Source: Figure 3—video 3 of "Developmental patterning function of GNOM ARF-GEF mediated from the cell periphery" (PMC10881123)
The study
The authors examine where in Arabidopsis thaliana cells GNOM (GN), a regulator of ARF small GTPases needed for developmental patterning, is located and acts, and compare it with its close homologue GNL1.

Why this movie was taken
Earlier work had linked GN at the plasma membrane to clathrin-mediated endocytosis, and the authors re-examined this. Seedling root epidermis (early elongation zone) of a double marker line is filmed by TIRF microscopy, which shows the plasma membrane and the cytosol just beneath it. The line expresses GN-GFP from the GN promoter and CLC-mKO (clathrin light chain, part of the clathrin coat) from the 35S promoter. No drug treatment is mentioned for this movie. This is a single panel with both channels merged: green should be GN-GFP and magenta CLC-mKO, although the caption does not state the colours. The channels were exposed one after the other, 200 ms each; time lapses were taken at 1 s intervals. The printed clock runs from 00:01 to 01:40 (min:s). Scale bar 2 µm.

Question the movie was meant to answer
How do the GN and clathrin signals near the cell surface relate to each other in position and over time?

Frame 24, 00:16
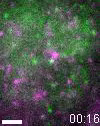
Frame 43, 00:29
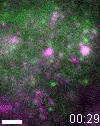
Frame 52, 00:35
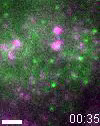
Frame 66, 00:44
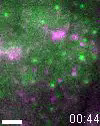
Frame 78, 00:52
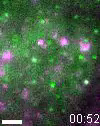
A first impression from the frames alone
A lasting GNOM site becomes visible just after a large clathrin body leaves, perhaps a newly formed site. Seen: there is no clear compact GN-GFP punctum here in the sampled frames up to 00:26. A clathrin body about 1 µm across, with its own GN signal, stands within about 1 µm at 00:28-00:29 and is gone by 00:30. A fixed punctum is then visible from about 00:31, looks pale (some CLC-mKO) at 00:35-00:37, and is strongly GN and stationary by 00:40, lasting to the end. Inference: a passing TGN or Golgi-TGN pair could have delivered or triggered GNOM at the surface. Most other sites were already faintly present at the start, so this may be the only site whose birth is visible. A local change in depth is the main alternative.

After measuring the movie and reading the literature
Site was there before clathrin body came
One GNOM spot that seemed to be born just after a clathrin-rich body passed was already faintly present from the first second of the movie; it only became two to three times brighter, and why is not settled.

The tests that would show a birth came out against it, and the test that would show delivery by the body (photoconversion, or more two-colour cells) cannot be run here.

The first reader proposed that a lasting GNOM (GN) site appeared just after a large clathrin body left. The body is real: about 1 µm away at 00:27-00:29, carrying some GN, gone by 00:30. The bright later spot is real. The birth is not. In the green movie of the same field a compact spot sits there in the first frame. Before the body the signal exceeds the off-site 95% level in 24 of 26 time points, and its early mean beats 300 of 300 off-site places. A harsher comparison, letting each off-site place pick its best offset, is beaten in 290 of 300. A few single frames do look empty.

What is seen is a two- to threefold brightening: 46, dipping to 32, back to 47 before the body, 53 during it, then 89 and 107. A ramp starting at 18-24 s fits better than a step, though the steepest part follows the body.

The cause is untested. Local background rises at the same time (r = 0.79), as does the next site towards the edge, which suggests a change in depth or contact. Against that, only 6 of 16 other sites rise, 2 fall, only 2 of 6 within 3.0 µm rise, and after the first minute spot and background diverge. Slow loading of GN onto an existing site is about as likely.

If clathrin bodies fed sites, departures should be followed by gains. Across 24 visit ends at 10 sites the mean change was -5.1; 6 gained and 12 lost more than 10 levels, and time-shifted visits did better in 99% of cases. The event at issue is the largest gain of the set; the same site's two later visits gave -1 and -16. These events are not independent. In two other GN movies without clathrin, lasting sites at least doubled in 4 of 31 and 5 of 92, so such brightening is uncommon but not unique.

The nearest paper opened is the source itself: it reports GN puncta lasting beyond 100 s and distinct from clathrin pits, and its Fig 3B kymographs already show brightness varying along lasting lines. Fig 3 supplement 1 is a clathrin-adaptor control without GN. What is left as new is one uncommented brightening of one site. Low interest.

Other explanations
1. Birth of a site from, or triggered by, the body: about 2%. For: this visit end has the largest gain of 24 (+49; +57). Against: spot present in 24/26 earlier time points; ramp onset at or before the body's arrival.
2. Body tops up an existing site: about 7%. For: steepest rise follows the departure; the body carries GN. Against: 24 visit ends at 10 sites give mean change -5.1; 6 gain >10, 12 lose >10; time-shifted visits give +0.8 ± 3.0, 99% of shifts at least as high as observed (same-site ends and nearby sites are not independent). The site's later visits, ending s62 and s80, gave -1 and -16. Not a test of whether this one body delivered GN.
3. Glare of the body or noise as the source of the lasting spot: about 1%. Body gone by s30, compact spot lasts 70 s.
4. Why the first reader missed the early spot: it is faint and sits in broad green and magenta haze in the merge (inference).

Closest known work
PMC10881123 (source, opened in passages and figures) is nearest: same lasting GN puncta, distinct from clathrin pits. Left over: only an uncommented 2-3 fold brightening of one site, with visible but undiscussed brightness changes already in Fig 3B.
PMC10656550 (opened, passages): Golgi bodies leave cortical STELLO/cellulose-synthase compartments by tail stretching; like the reader's idea of an organelle leaving a lasting dot, but other proteins, and no such tail is shown here.
PMC8748900 (opened, passages): GNOM with PRAF/RLD; no TIRF site formation in the passages returned.
PMC5401915 (not opened): single-event plant endocytosis by TIRF, method relative only.

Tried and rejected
Absence before 00:28: tested and rejected. Drift-only window: early values of 20-28 because it missed the centre; replaced by a tracked window. Distances printed as 'dist um' in a check are half the true values (wrong scale); corrected in a check. Depth as the sole cause: weakened, since only 6 of 16 sites rise. Visit effect across sites: none, tending to losses. First brightening count in other movies (98/205, 35/182) used an inflated ratio and weak sites; replaced by a check. A red spot near the site at s30-33 lies several pixels below it, not counted.

